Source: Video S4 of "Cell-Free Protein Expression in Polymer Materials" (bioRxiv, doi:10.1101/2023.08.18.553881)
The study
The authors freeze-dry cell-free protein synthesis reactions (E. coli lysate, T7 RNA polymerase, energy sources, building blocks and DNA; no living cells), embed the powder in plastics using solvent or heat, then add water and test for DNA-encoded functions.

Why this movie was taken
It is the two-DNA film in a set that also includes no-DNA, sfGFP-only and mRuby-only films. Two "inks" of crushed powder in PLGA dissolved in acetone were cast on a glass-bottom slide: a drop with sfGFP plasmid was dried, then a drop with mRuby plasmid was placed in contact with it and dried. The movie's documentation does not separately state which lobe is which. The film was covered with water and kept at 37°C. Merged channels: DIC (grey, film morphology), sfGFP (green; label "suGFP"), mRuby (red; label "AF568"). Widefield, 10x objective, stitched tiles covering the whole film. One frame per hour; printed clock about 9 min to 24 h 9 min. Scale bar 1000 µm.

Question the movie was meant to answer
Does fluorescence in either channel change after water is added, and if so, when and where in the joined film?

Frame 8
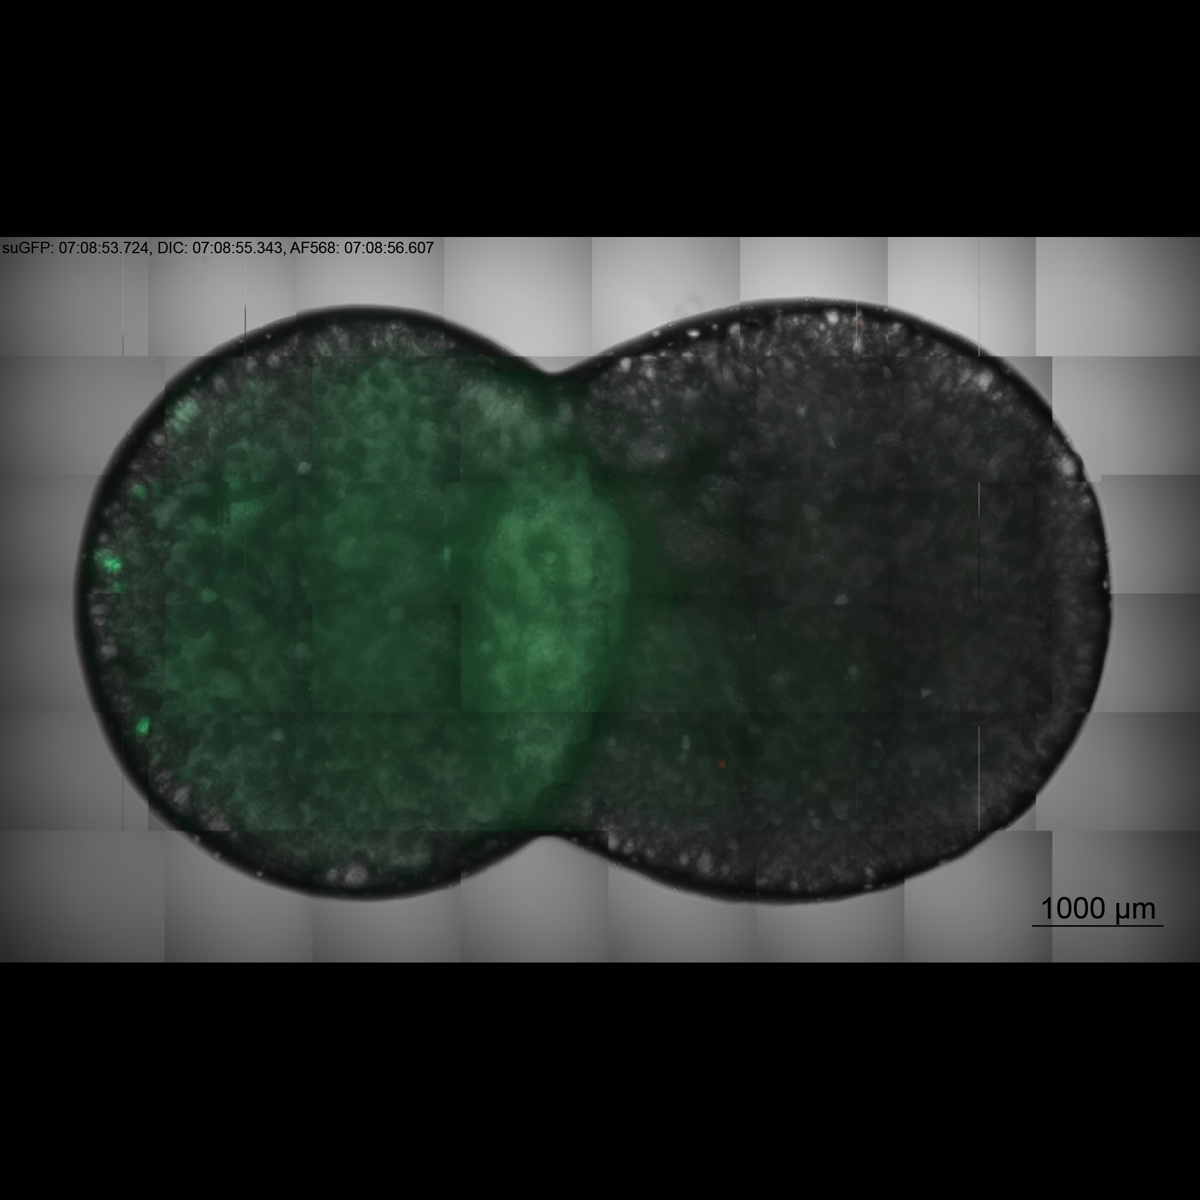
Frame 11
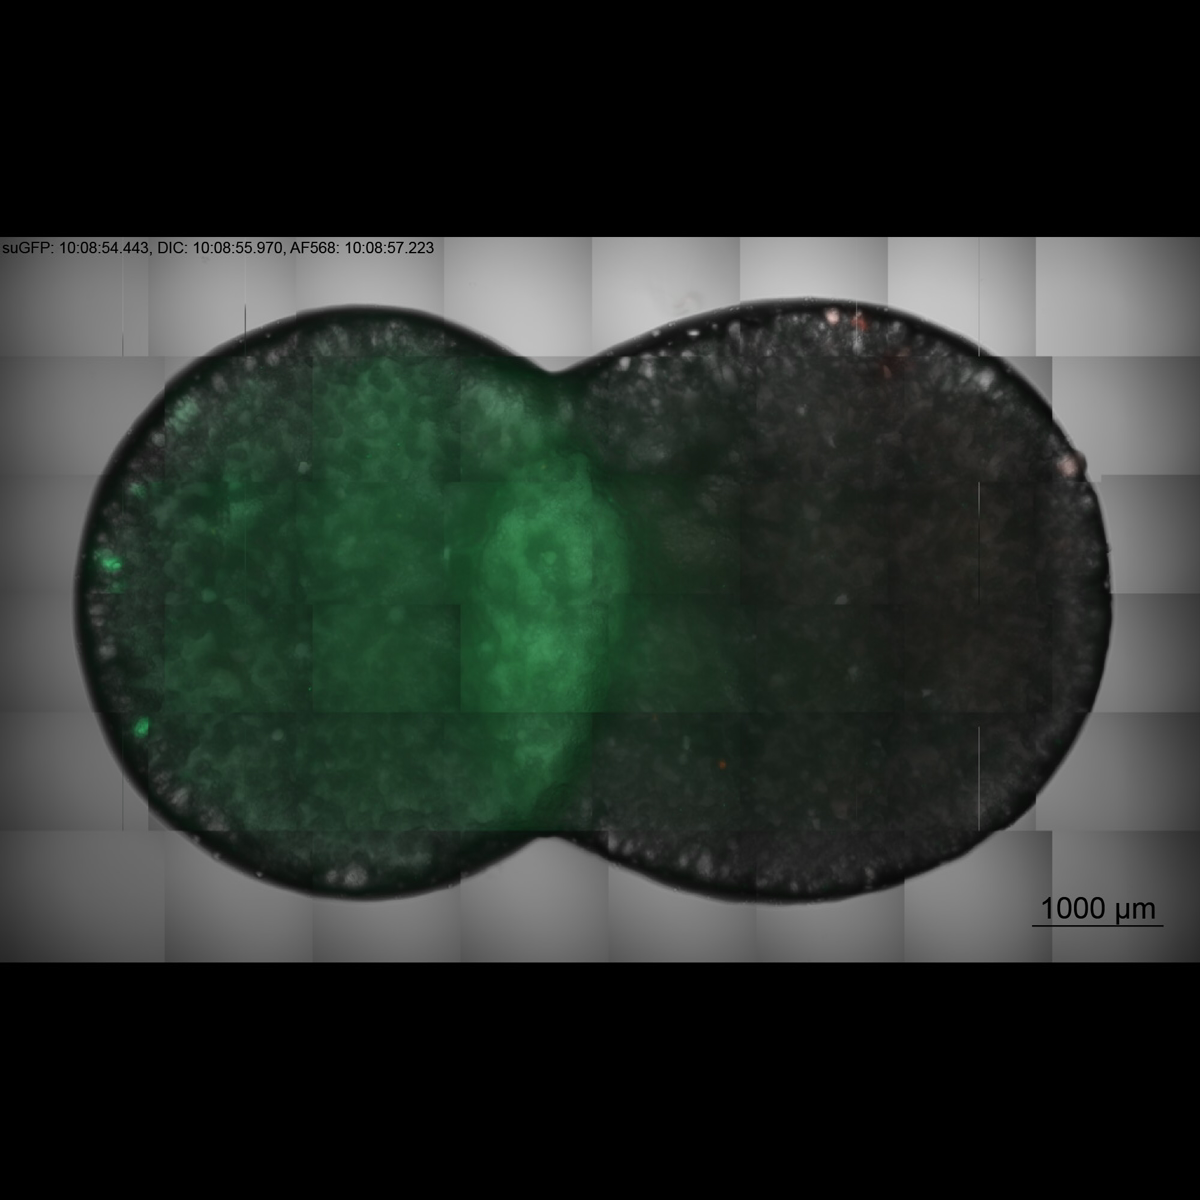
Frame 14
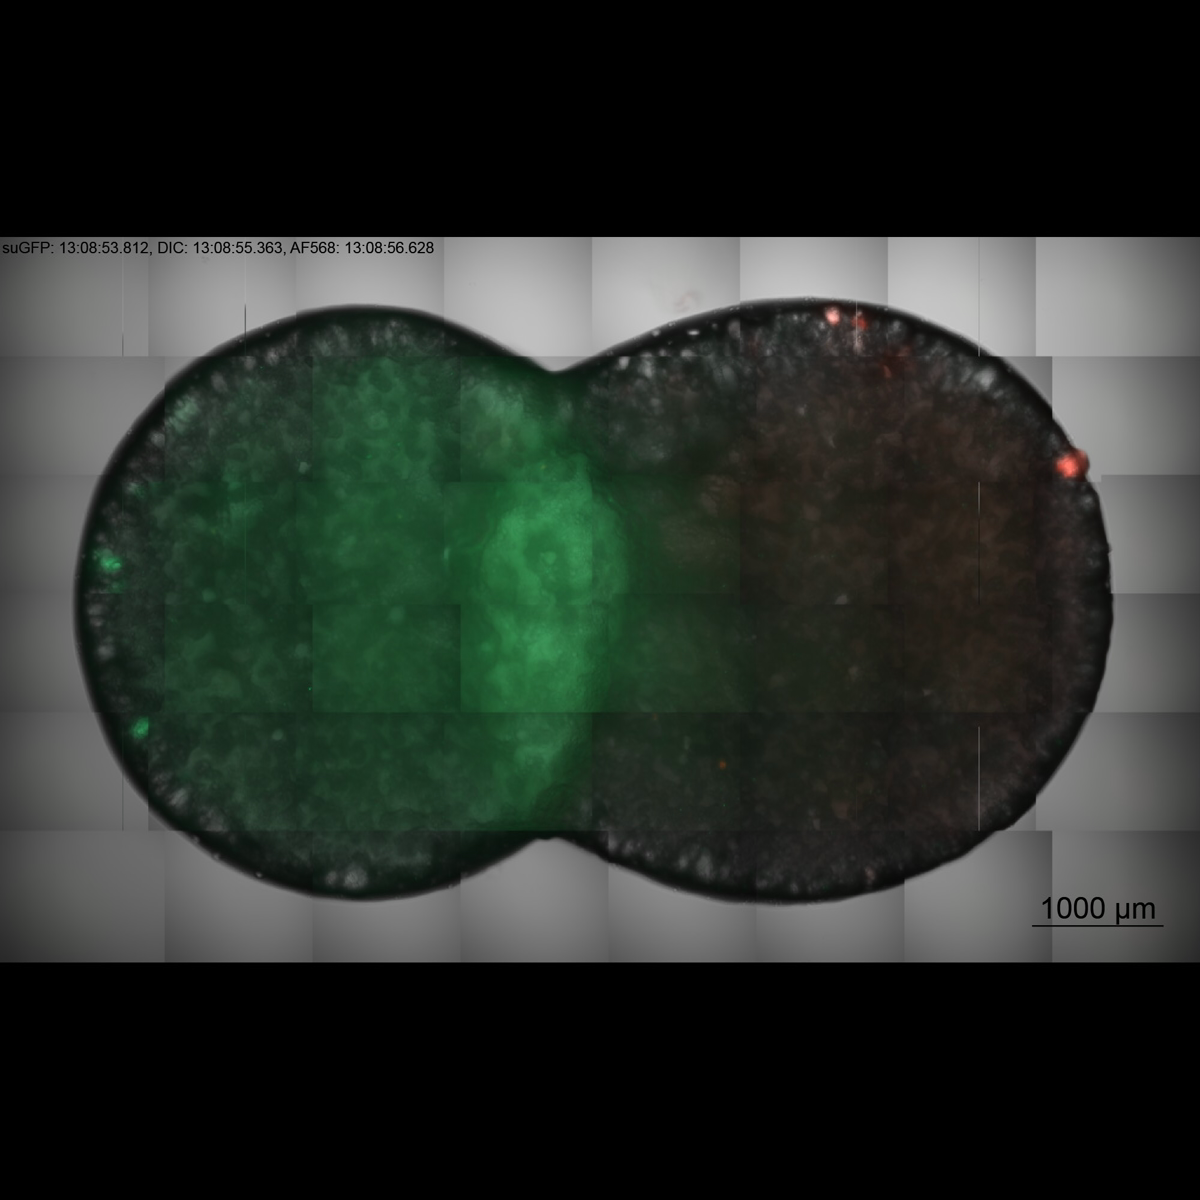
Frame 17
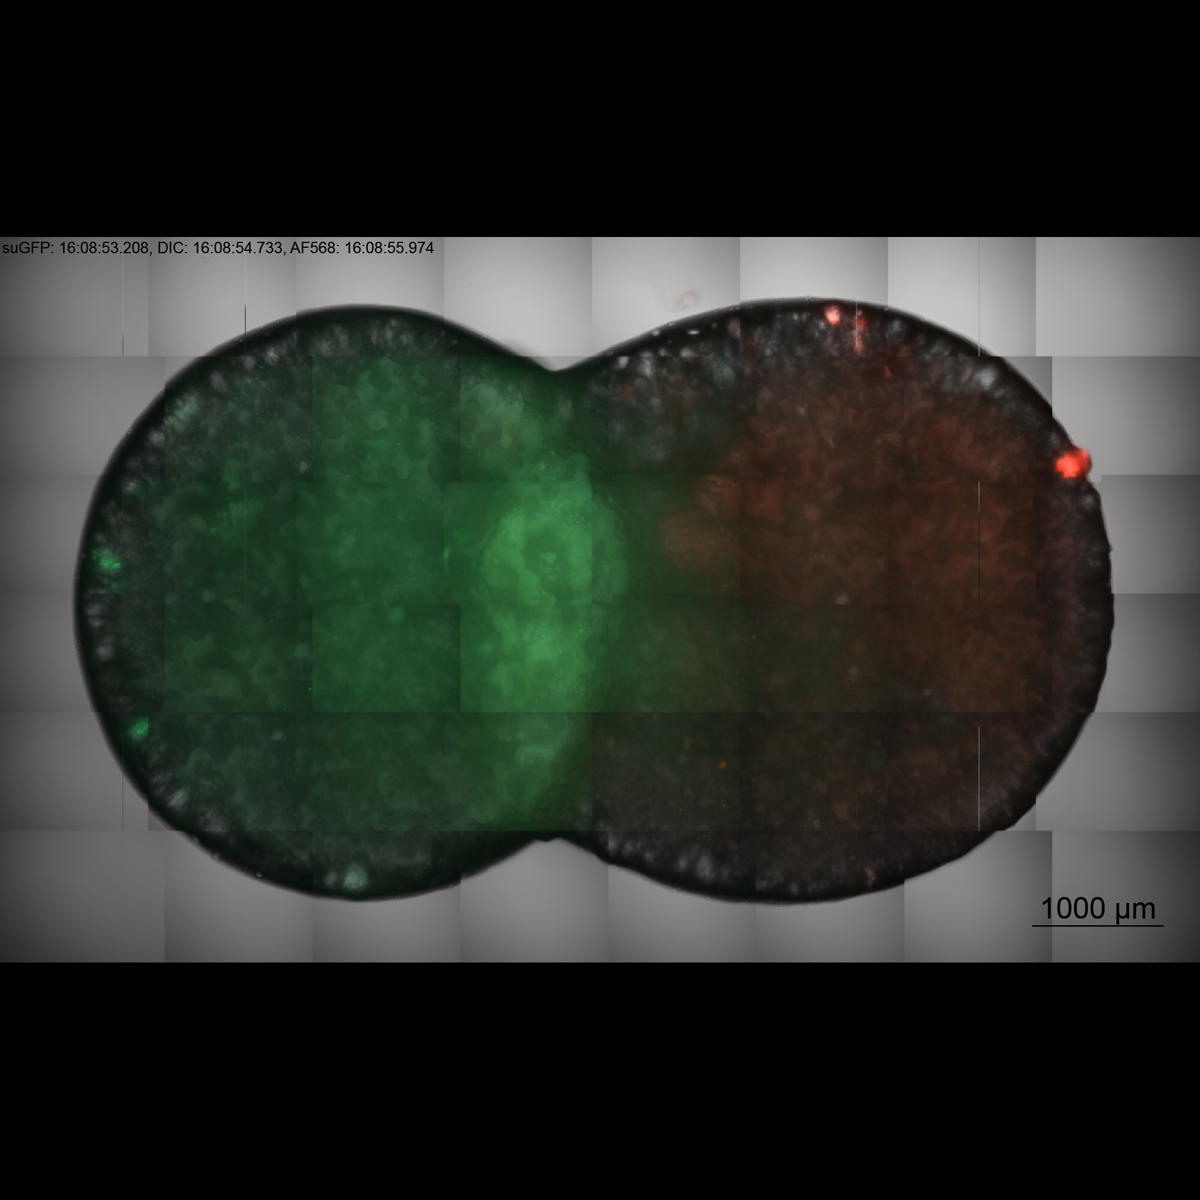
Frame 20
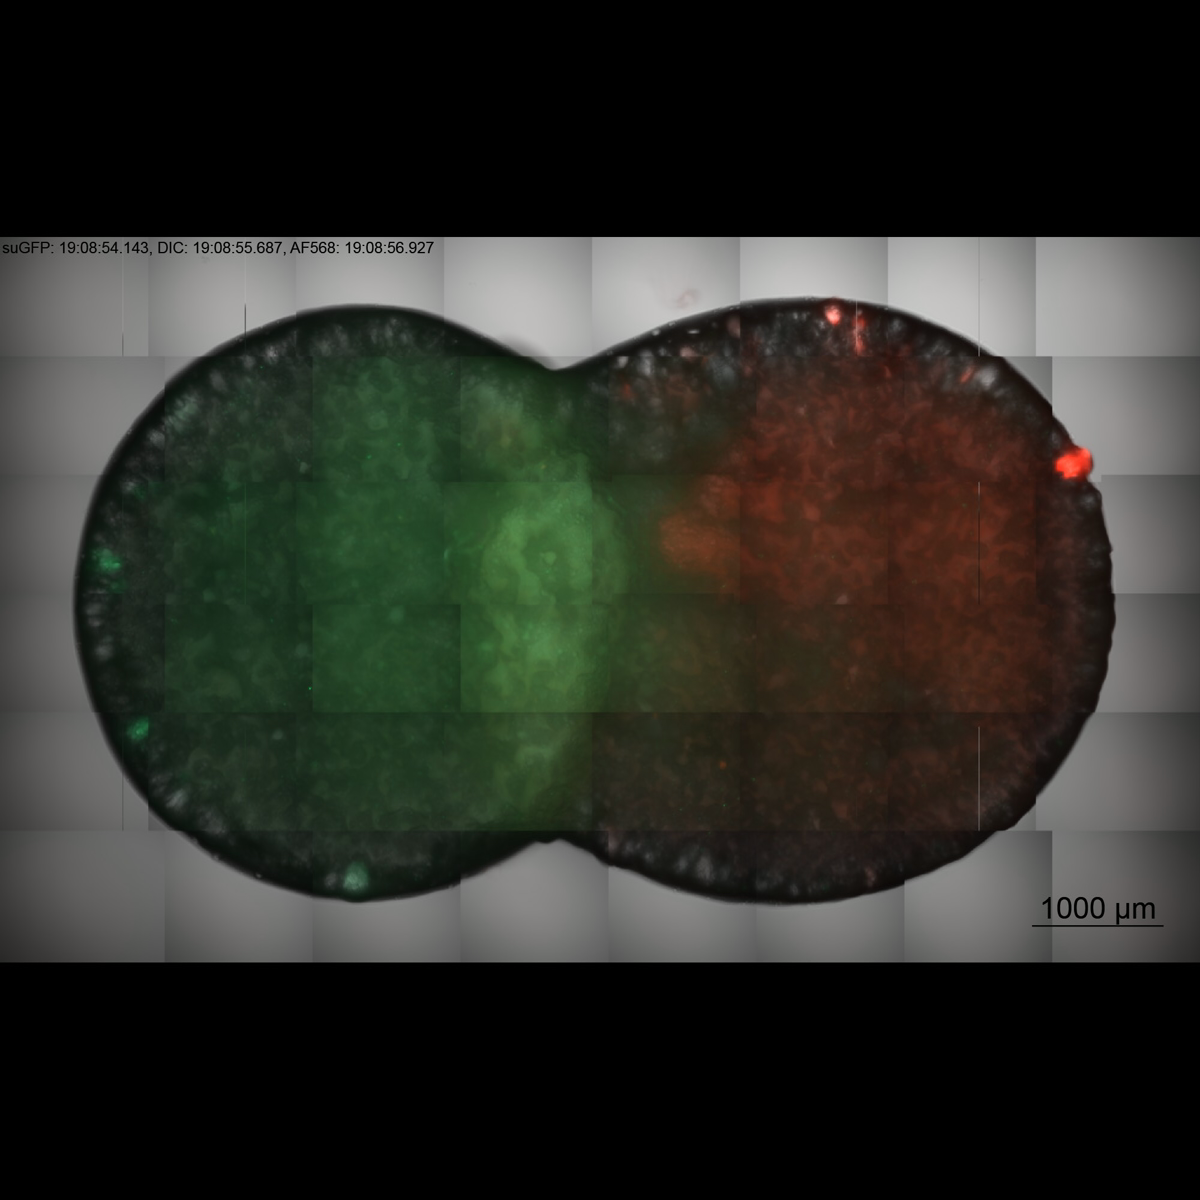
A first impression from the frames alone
MRuby keeps rising for about ten hours after the neighbouring sfGFP reaction stops gaining. Frames: sfGFP appears at about 2 h, peaks near 14 h and then fades. mRuby appears in rim foci at 7-8 h, spreads through the interior by 13 h and is still brightening at 24 h. Established: purified mRuby matures in hours, not tens of hours, and maturation needs oxygen. The inks should share similar lysate and energy supplies, so one batch-reaction lifetime plus solution maturation does not explain the curve. Inference: either the dense wet polymer keeps translation going unusually long in this lobe, or a large pool of dark mRuby forms early and is oxidised slowly as lysate respiration declines. The second case would make the film a slow-release oxygen recorder. The companion mRuby-only film finishing by about 20 h suggests that the joined geometry may lengthen the rise.

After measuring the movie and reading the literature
Red reporter keeps brightening after green levels off
In a two-part plastic film that makes green and red fluorescent proteins when wetted, the red one starts hours later and is still brightening at 24 h after the green has levelled off; the paper already plots this, and a late start followed by ordinary slow maturation is enough to fit the curve.

The tests that would separate the reader's two mechanisms, translation inhibitor, oxygen change, immunoblot and casting swap, cannot be run on a movie. One indirect oxygen test could be run, and it came out against the idea.

The pattern itself is real. In this one joined film, all 56 right-lobe blocks make over 70% of their red gain after 13 h and all 56 are still rising at 22-24 h. Green falls by over 5% in 30 of 35 left-lobe and 20 of 21 waist blocks. None of 196 blocks of the mRuby-only film behaves like the right lobe, and no block of the two films without mRuby DNA gains much red. Repeated frames, saturation and background drift do not explain it. Rim foci appear at about 9 h, not 7-8 h.

The paper already contains this. Figure 3C shows the same film, and Figure 3F plots three joined films still gaining red at 24 h while mRuby-only films level off. The authors attribute the lag to slow maturation. Figure 3E goes against the title: mean sfGFP in joined films edges upward to 24 h.

The reader argued that a batch lifetime plus ordinary maturation cannot explain the curve. From an immediate start that is right: two steps of normal speed misfit by 16-20%. But one added delay of 5-7.5 h brings the fit to 1.3-2.3%, even if synthesis stops at 10 h. Steadily slow oxidation with no delay fits worse, at 3.3-4.9%. The same fixed model is less good for the mRuby-only film (5.6%). So the film needs a late start, not an exotic rate. Whether translation or oxidation starts late is not known.

Joined geometry is confounded with dose: joined films carry 20 uL of reaction in the water that covers 10 uL in single films. Either could slow both reporters.

A green step appears without DNA (194 of 196 blocks, about 8.7 h) and later in the joined film. Flavins oxidised by returning oxygen could do this. Yet red starts before the step in 55 of 56 right-lobe blocks, step time does not predict mRuby timing there, and the sfGFP-only film has only a weak step at 13.4 h. It does not support an oxygen recorder.

Verdict: observation confirmed in one film and already plotted; the lengthened rise in joined films is supported by print (n=3); its cause is untested, and the slow-release oxygen reading is a minority hypothesis.

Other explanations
1. Oxygen or redox brake on maturation (0.25). First, the test that came against it: if a green step marks oxygen return and releases mRuby, red should follow it, but in the joined right lobe red starts BEFORE the step in 55 of 56 blocks and step time does not predict t50 (rho -0.09, p 0.5). In the mRuby-only film red starts before the step in 63 of 196 blocks; rho 0.37. For: the step is present without DNA (194 of 196 blocks, 8.7 h) and is later in the joined film (11.5-12.5 h), as is mRuby. But the sfGFP-only film shows only a weak step in 87 of 156 blocks at 13.4 h, unlike the other single films. No lateral oxygen front: red onset is not earlier at the rim (14 h within 60 px against 11 h deeper, fixed threshold). Needs oxygen change or sensor; cannot be run. 2. Unusually long translation (0.25). Fits do not need it: stopping the pulse at 10 h still fits to 1.5-2.6% with delay. Not excluded; needs inhibitor or immunoblot. 3. Constant slow maturation alone, the authors' account (0.2): too poor without a delay at normal rate; possible only with very slow steps. 4. Reaction dose per well rather than joined shape slows both reporters (0.5, overlaps the best explanation): Fig 3E-F blue curves are both slower; no dose series. 5. Diffusion across the joint: fits the late, smaller red in left lobe and waist (t50 17-18 h), not the right lobe. 6. Optical change: DIC term falls smoothly without a jump and control films gain little red (8.0 and 4.0). 7. Green decline is bleaching, acid or leakage, not end of synthesis: open; 156 of 156 sfGFP-only blocks also fall over 5%.

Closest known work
Nearest: source preprint 10.1101/2023.08.18.553881 (opened): same film, same curves, explained as slow mRuby maturation. What is left as new: the fitted 5-7.5 h start delay, the 20 versus 10 uL confound, and the green step without DNA; all are small and the last two untested. Nearest other paper: PMC8952768 (opened passages): an mRuby2-derived timer with a blue form and 15 h red half-time at 37 C; same scaffold and slow oxidation, but an engineered mutant and purified protein. PMC8938947 (opened passages): in yeast sfGFP matures in about 7 min and red proteins need two steps; same principle, no mRuby2 there and no film. PMC4754705 (opened passages): calls mRuby2 fast-maturing, in cells. PMC9231254 (opened passages): flavins fluoresce near 525 nm and are redox active, a lead for the green step. PMC12267110 (search abstract only): day-long maturation of mEos4b. Searches for oxygen-limited maturation in cell-free reactions found no direct match, limited to open titles and abstracts. The 2.5 h half-time of mRuby2 is recalled, not opened.

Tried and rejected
My first model, without a delay and with a 19.5 h grid limit, suggested ordinary maturation could not fit; with a delay it does, so that claim is withdrawn. Green step as a trigger of mRuby: rejected in its simple form (55 of 56 right-lobe blocks start before it). Green step as red crosstalk: timing stable for crosstalk 0.10-0.16 in the joined film and present with no DNA. Green step as a global lamp event: timing differs between films and DIC shows no jump. Edge-inward front: not seen, though the rim is dark. Repeated frames, saturation, background drift: not the cause. One model run stopped with an error before any fit and was repeated.

